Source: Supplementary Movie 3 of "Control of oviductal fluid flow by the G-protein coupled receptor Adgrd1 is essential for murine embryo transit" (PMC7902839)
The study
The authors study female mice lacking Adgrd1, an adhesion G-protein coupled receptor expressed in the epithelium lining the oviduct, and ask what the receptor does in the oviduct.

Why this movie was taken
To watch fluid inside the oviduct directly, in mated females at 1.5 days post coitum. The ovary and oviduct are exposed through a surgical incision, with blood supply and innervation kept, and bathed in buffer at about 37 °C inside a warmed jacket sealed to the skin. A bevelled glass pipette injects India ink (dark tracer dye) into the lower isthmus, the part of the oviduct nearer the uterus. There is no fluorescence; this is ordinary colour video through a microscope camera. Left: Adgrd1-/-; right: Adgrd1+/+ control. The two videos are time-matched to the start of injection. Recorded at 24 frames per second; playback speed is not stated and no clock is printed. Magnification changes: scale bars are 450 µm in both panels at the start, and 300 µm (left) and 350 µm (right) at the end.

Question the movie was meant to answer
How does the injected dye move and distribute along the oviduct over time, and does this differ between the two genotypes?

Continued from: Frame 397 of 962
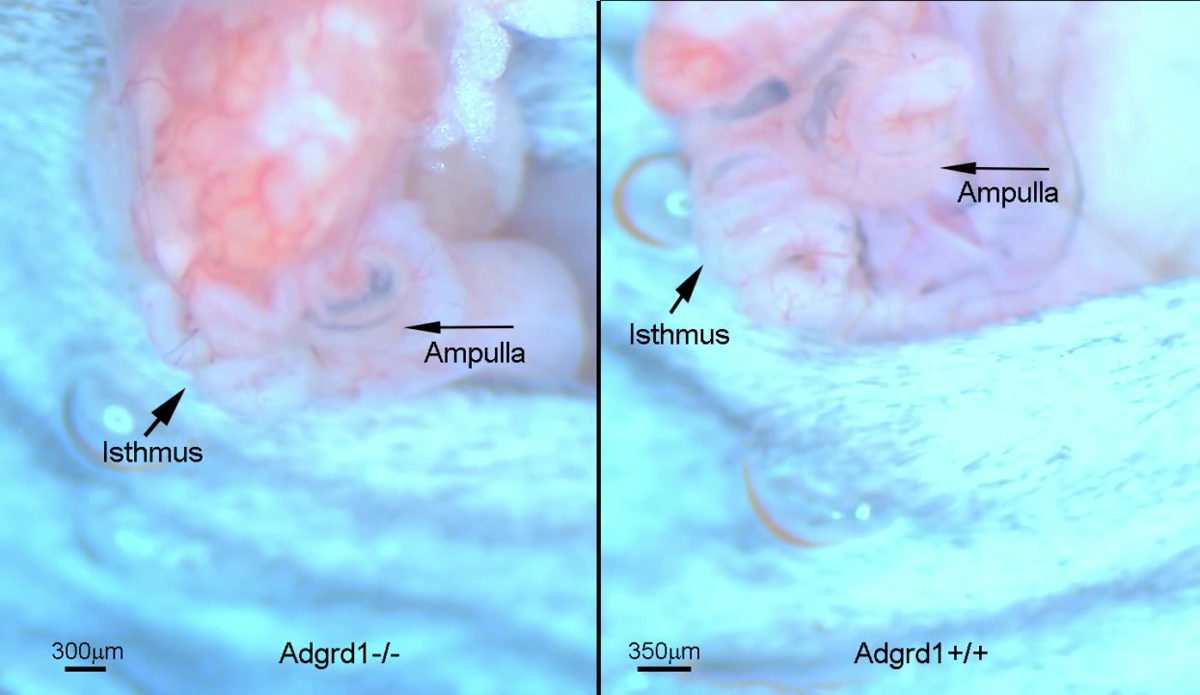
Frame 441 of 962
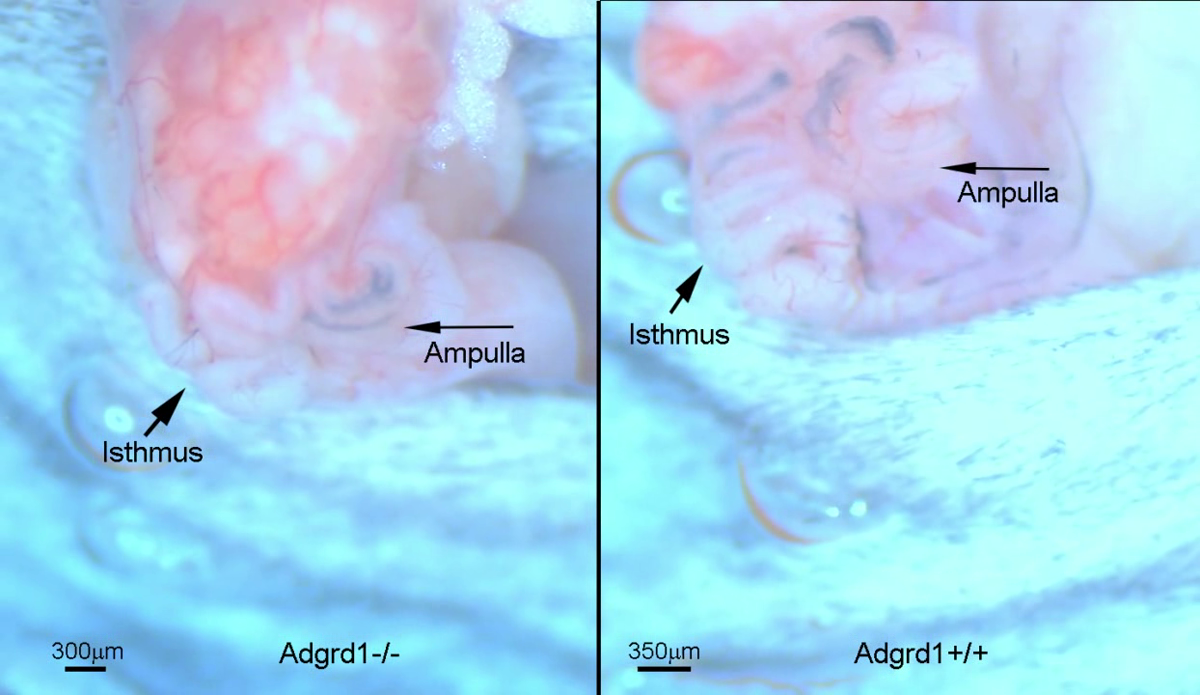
The control oviduct again squeezes ink from one loop into the next, its clearest emptying and filling so far. After a brief blur, the wedge stretches out and thins stepwise from frame 412 to 441, leaving a slim streak with a small dark tip. Over the same frames the loop beyond it, whose crescent had emptied, gains a dark, broken line by about frame 419 and a thick crescent by frame 441. Opposite changes in neighbouring loops under steady focus are hard to explain by tilt alone. They fit circular muscle closing on one segment while the next relaxes, and this third filling of the crescent comes about 90 frames after the second, so the contraction recurs every few seconds. Any background flow or ciliary contribution cannot be separated. The mottled band persists, but only traces of ink extend into the coil at the ampulla label.

In the knockout, the hook's body pales a little further while the line outside it and the compact end stay dark, and no ink returns to the isthmus curves. The contrast is between cyclic exchange in the control and one-way clearance in the knockout, but with one animal of each genotype it cannot yet be assigned to Adgrd1.

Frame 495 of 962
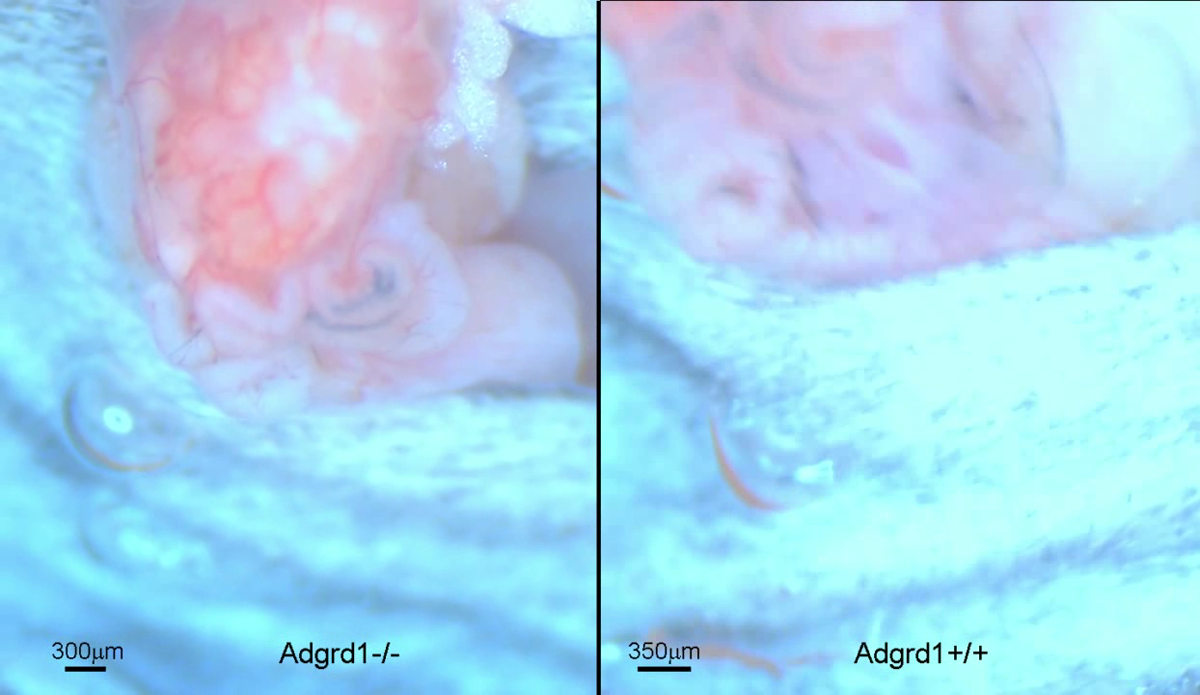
The control oviduct now squeezes ink onward from the crescent, through the mottled band and into the coil labelled as ampulla. The crescent is still full at frame 450 but shrinks to a small dark spot by about frames 463 to 469, while the band darkens into a solid curve. From about frame 473 that ink spreads along the outer arc of the ampullary coil, and by frames 485 to 491 a fine U-shaped line marks the inner turn as well. Emptying followed by filling in three successive segments, under fairly steady focus, strongly suggests a wave of circular muscle contraction moving toward the ovary. Ink has thus reached this coil in quantity only about 19 to 20 s into the movie at the nominal rate. The wedge becomes thicker again, so its segment refills between squeezes. Whole-tissue movement and blur hide the outcome by frame 495.

In the knockout, ink entered its ampullary coil within the first few seconds. The hook's body continues to pale while its compact end and the line outside it remain through a brief whole-tissue shift. Ink is being cleared or redistributed slowly there, without visible muscle cycles.

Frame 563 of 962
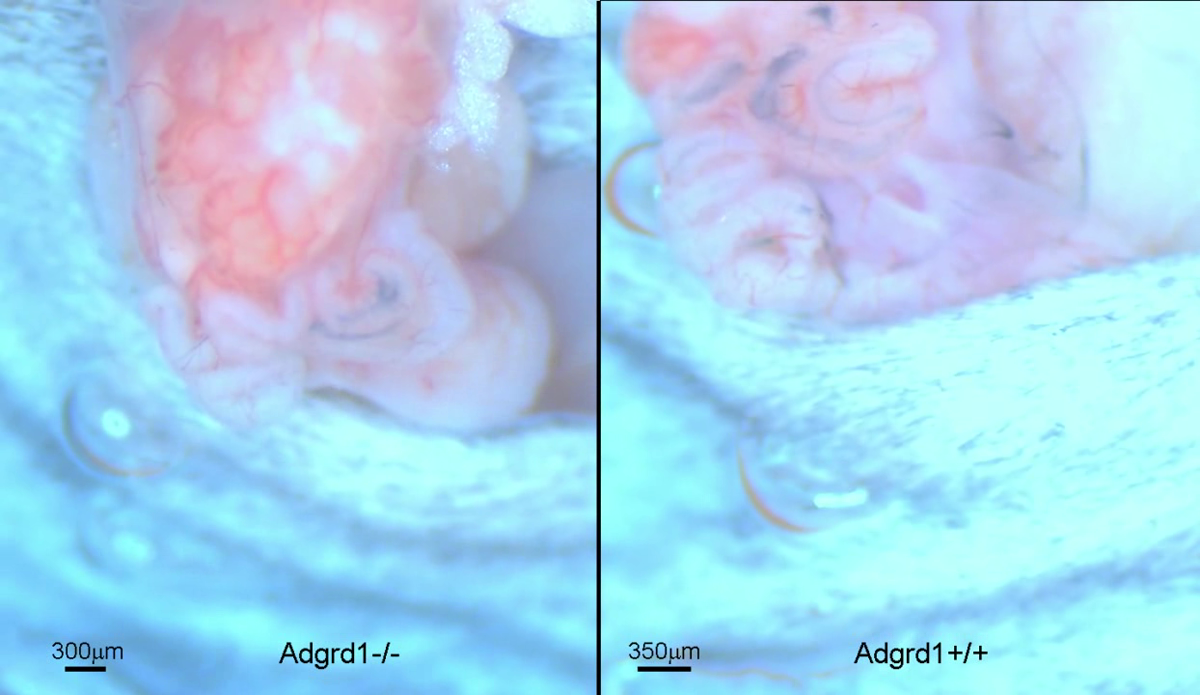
The control oviduct keeps moving ink between loops, now apparently in both directions. Once the view recovers by frame 503, the wedge empties while a beaded line and then a thick crescent fill in the next loop, reaching the edge of the view by frames 527 to 541. The crescent then shrinks from about frame 543. The band on its ovarian side darkens over the same frames, but so does the wedge on its isthmus side, by frames 549 to 563. The isthmus curves behind the wedge hold almost no ink, so some of this refill has probably been squeezed back from the crescent. A contraction closing on the middle segment would push ink both ways, mixing as well as transporting. The outer arc of the ampullary coil pales, although the fine U-shaped line in its inner turn stays visible, so some ink has stayed in the ampulla.

In the knockout, the hook's body fades to a trace while its compact end and the line outside it stay dark, and the isthmus stays clear. The rounded pale tissue beside the coil, of uncertain identity, steadily draws in. Neighbouring tissue can thus move or contract without visibly displacing the ink.

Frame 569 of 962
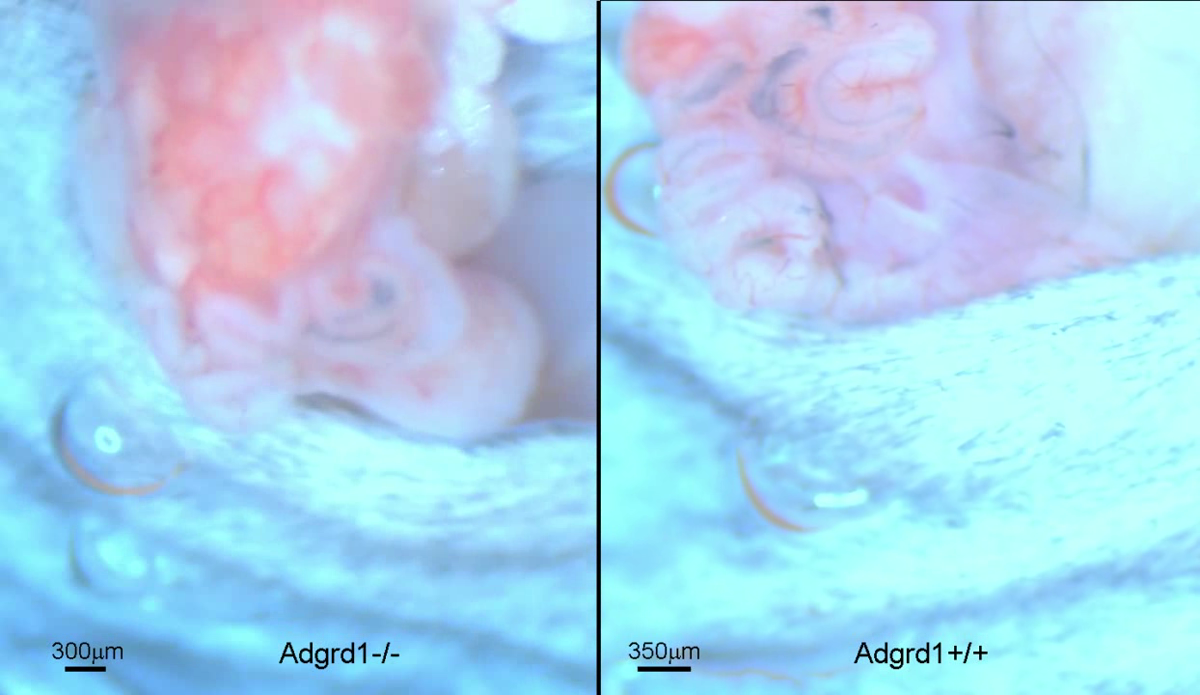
Neither oviduct visibly moves its ink over these six frames. In the knockout, the ovary, coils and neighbouring tissue shift and lose focus together, deepest around frame 567, then largely return. The compact dark end of the hooked streak and the curved line below it stay in the same loop, so the jolt, probably a breath, passes through the tissue without displacing the ink. The rounded pale tissue beside the coil moves with everything else, so this shift is not further contraction.

In the control, the outer streak, the dark patch in the next loop and the thin lines beside the ampulla hold their positions while the tissue stays still and in focus. The ink is therefore at rest between the slower exchanges seen earlier, which fits intermittent squeezing by muscle better than a fast, continuous stream, although a slow flow could not be detected over so short an interval.

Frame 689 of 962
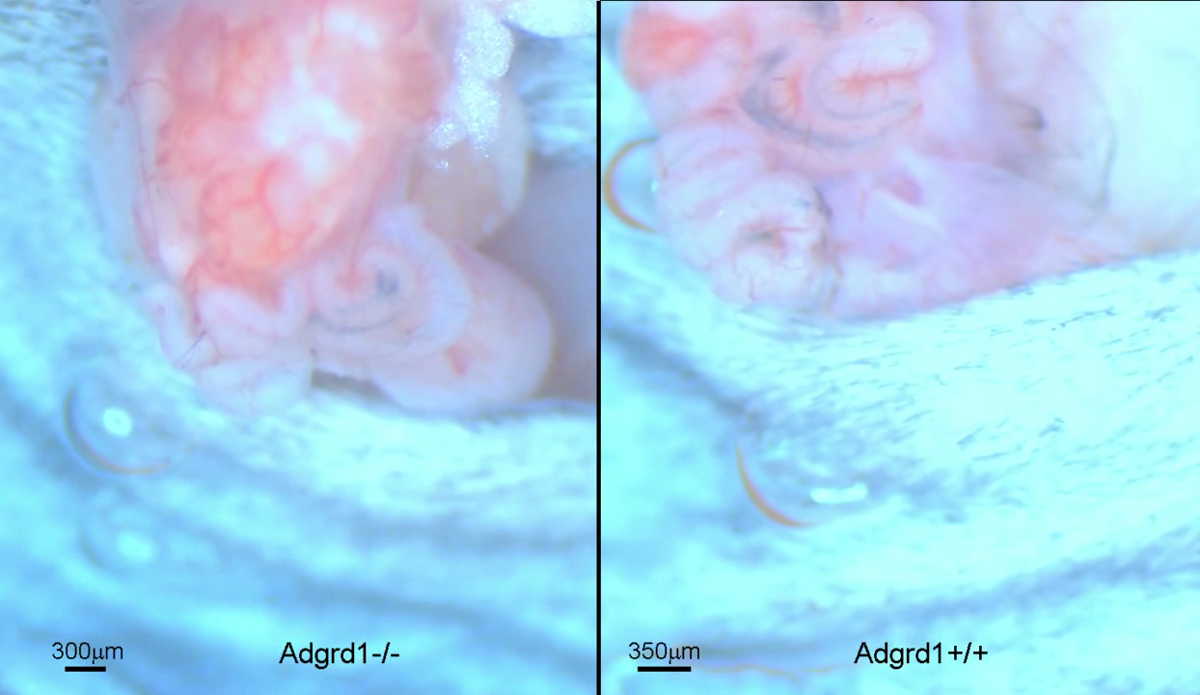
The control oviduct repeats its exchange cycle and drives ink back into the ampullary coil. Its wedge pales from about frame 581 and has nearly emptied by frame 609, while the crescent beyond it refills and is full by about frames 609 to 627. The crescent then shrinks as a dark spot and streak return to the wedge by frames 627 to 657, with the isthmus curves behind still pale, so ink has again slipped back as well as forward. From about frame 649 the band darkens and drains into a long continuous curve along the outer arc by frame 689, while the wedge empties and the crescent starts to refill. Recurrent circular muscle contraction is the likeliest driver. Ink is mostly passed to and fro, with some advance into the ampulla; fluid flow may add a slower bias that cannot be separated here.

In the knockout, the hook's body is almost gone, but its compact end and the line outside it keep their places through a blur at frame 629. The rounded tissue beside them changes outline and its vascular patch shifts, so it contracts or rolls, yet the ink stays put. Nearby movement is therefore not enough to displace it.

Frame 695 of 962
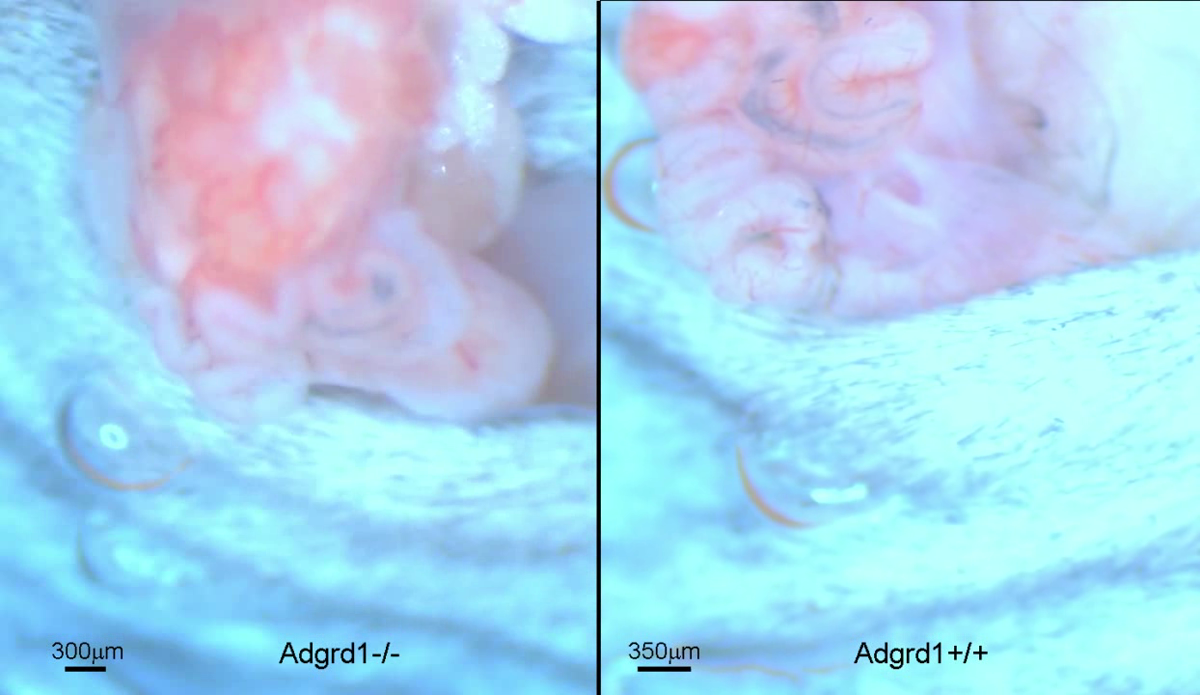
Neither oviduct visibly moves ink along its lumen over these six frames. In the knockout, a brief jolt carries the ovary, coils and rounded neighbouring tissue together and out of focus, most strongly around frame 692, before they nearly return by frame 695. The compact dark end of the ink streak and the curved line below it keep their spacing and stay in the same loop, so the jolt does not squeeze the lumen. Similar blurs near frames 567 and 629 give a roughly even spacing, which strengthens the case for breathing over oviduct contraction. The rounded tissue keeps its outline and reddish patch, so it shows no separate contraction here.

In the control, the long curve beside the ampulla remains filled and the neighbouring patch stays in place while the tissue is still. The squeeze that refilled this stretch has therefore paused, as expected if muscle acts intermittently. Slow fluid flow or ciliary transport could continue undetected in both animals, so this interval adds nothing to the genotype comparison.

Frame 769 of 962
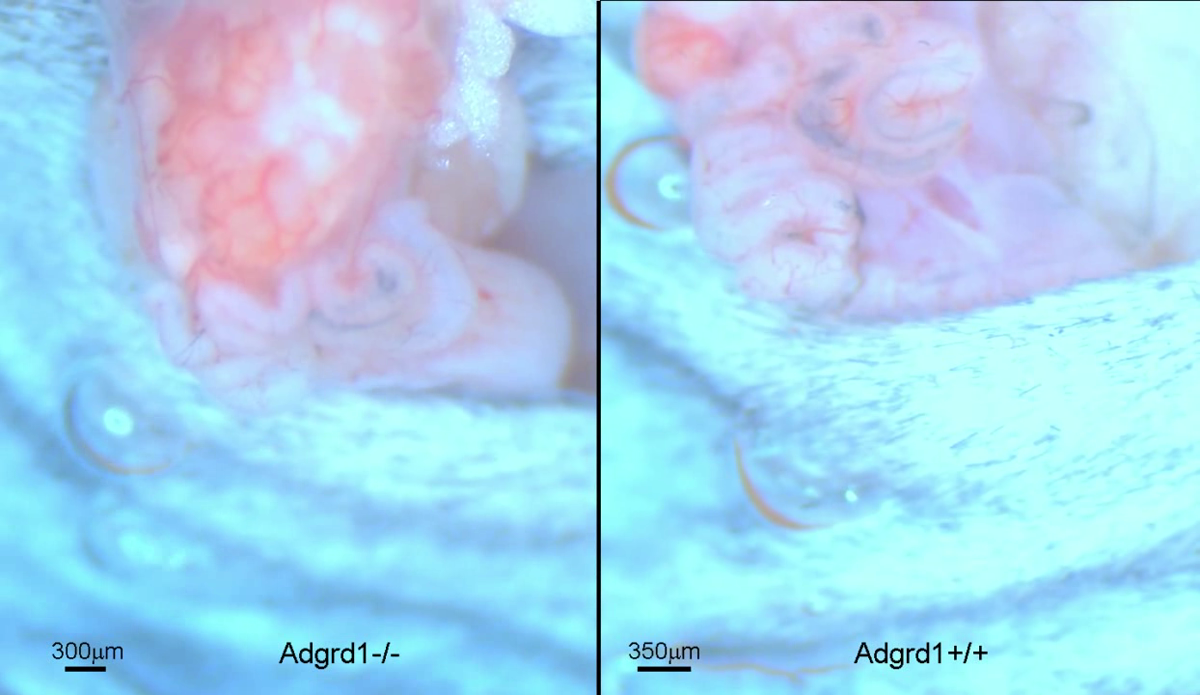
The control oviduct runs through another exchange between the wedge and the crescent while holding ink in the ampullary coil. After a jolt of the whole tissue around frame 707, the wedge, nearly empty at frame 695, shows a dark tip and streak by frames 713 to 735 as the crescent beyond it shrinks to a small spot. The wedge then pales again by about frame 751, its last ink lying at the isthmus-side end, and the crescent is a darker, hooked mark by frame 769. Alternate filling of these two segments fits circular muscle contraction that shuttles ink both ways. The outer arc beside the inner U becomes broader and more diffuse, probably as ink mixes among mucosal folds, although the tissue also slides and turns. No clear net advance is visible.

In the knockout, the rounded tissue lengthens and its vascular patch moves toward the ovary and shrinks, which suggests rolling or slow contraction. The compact end and the line outside it stay in the same coil, and the isthmus remains clear of ink. The difference from the control persists, but injection, anatomy or a local closure in this one animal remain possible causes.

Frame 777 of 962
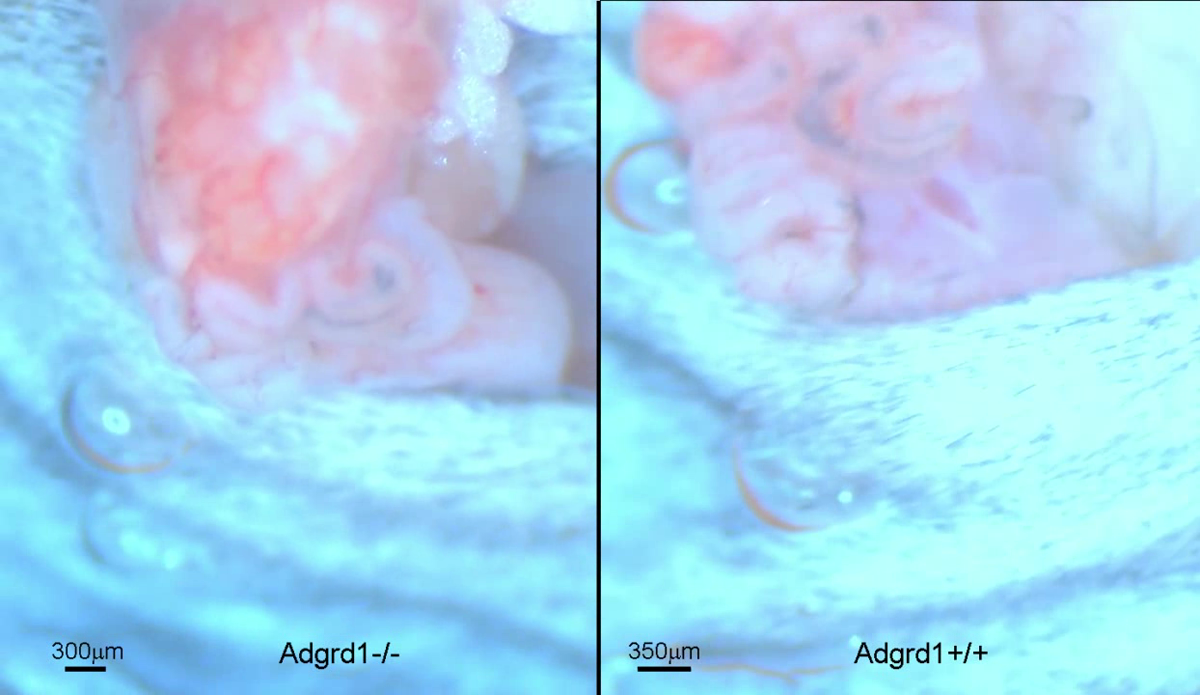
Neither oviduct visibly moves ink along its lumen over these eight frames. Each animal's tissue is jolted and defocused as a whole around frame 772, then largely returns by frame 776, as expected if a breath pushes the exposed organs and not if one oviduct segment contracts. In the control, the hooked mark in the crescent loop and the broad arc of the ampullary coil come back in the same places, and the wedge remains nearly empty. The arc's slightly uneven darkness is within what the softer focus could produce.

In the knockout, the compact dark end and the lower line also keep their places, so ink stays in its loop even when the whole organ is displaced. This jolt comes about 80 frames after the one near frame 692, against roughly 63 between the earlier ones, so the even rhythm I cited for breathing is less secure, although the shared movement of all the tissue still favours it. Slow fluid flow or ciliary transport would not show in so short an interval.

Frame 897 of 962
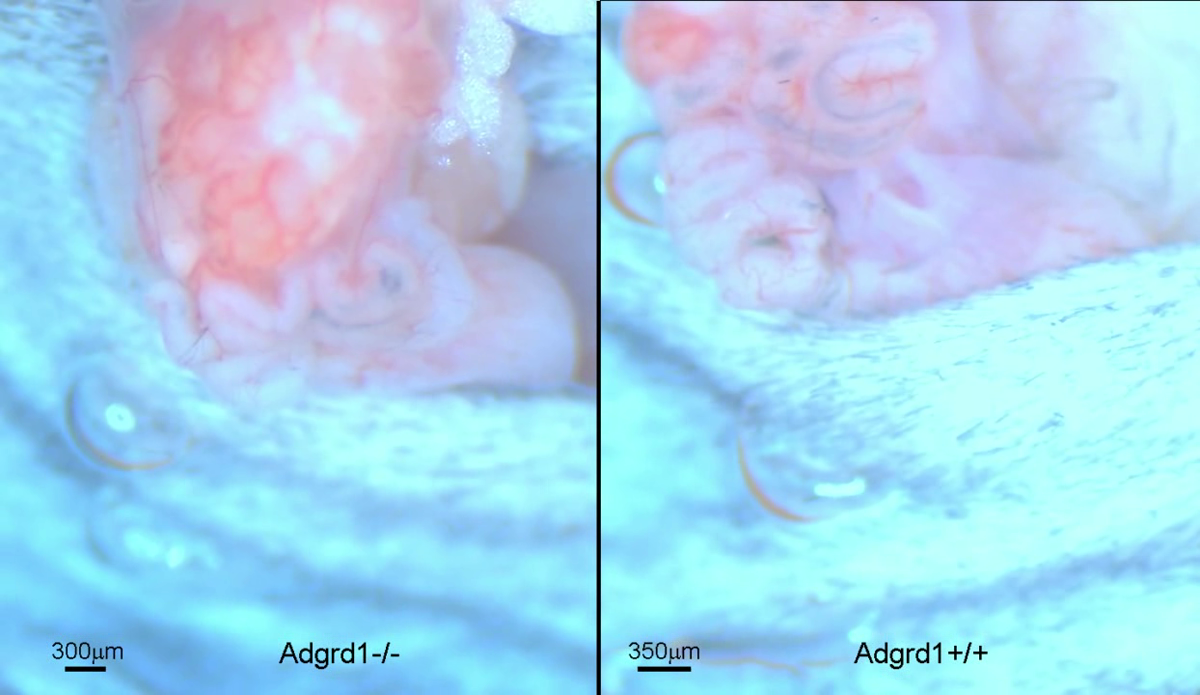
The control oviduct redistributes its ink again through the same chain of segments. The wedge regains a dark tip by frames 783 to 807 and pales by about frame 827, and the crescent empties over frames 803 to 821. The band bordering the ampullary coil is dark to about frame 847, then clears by frames 865 to 871 while the outer arc and the U-shaped line of the inner turn become more distinct. The wedge refills as a streak by frames 871 to 889, and its ink shifts to the isthmus-side end by frame 897. These alternating changes fit recurrent circular muscle squeezing, with ink moving both toward the ampulla and back toward the isthmus; sliding and turning of the tissue may exaggerate the U. The small dark centre in the puckered fold of the rounded coil was already present much earlier, so it is a shadowed crease and not newly arrived ink.

In the knockout, the compact dark spot stays in its coil through a whole-tissue jolt near frame 837, while the line outside it becomes fainter. The rounded tissue beside it loses its vascular patch from view, probably by rolling. The isthmus stays clear, so the remaining ink is diluting or slowly leaving without visible backflow.

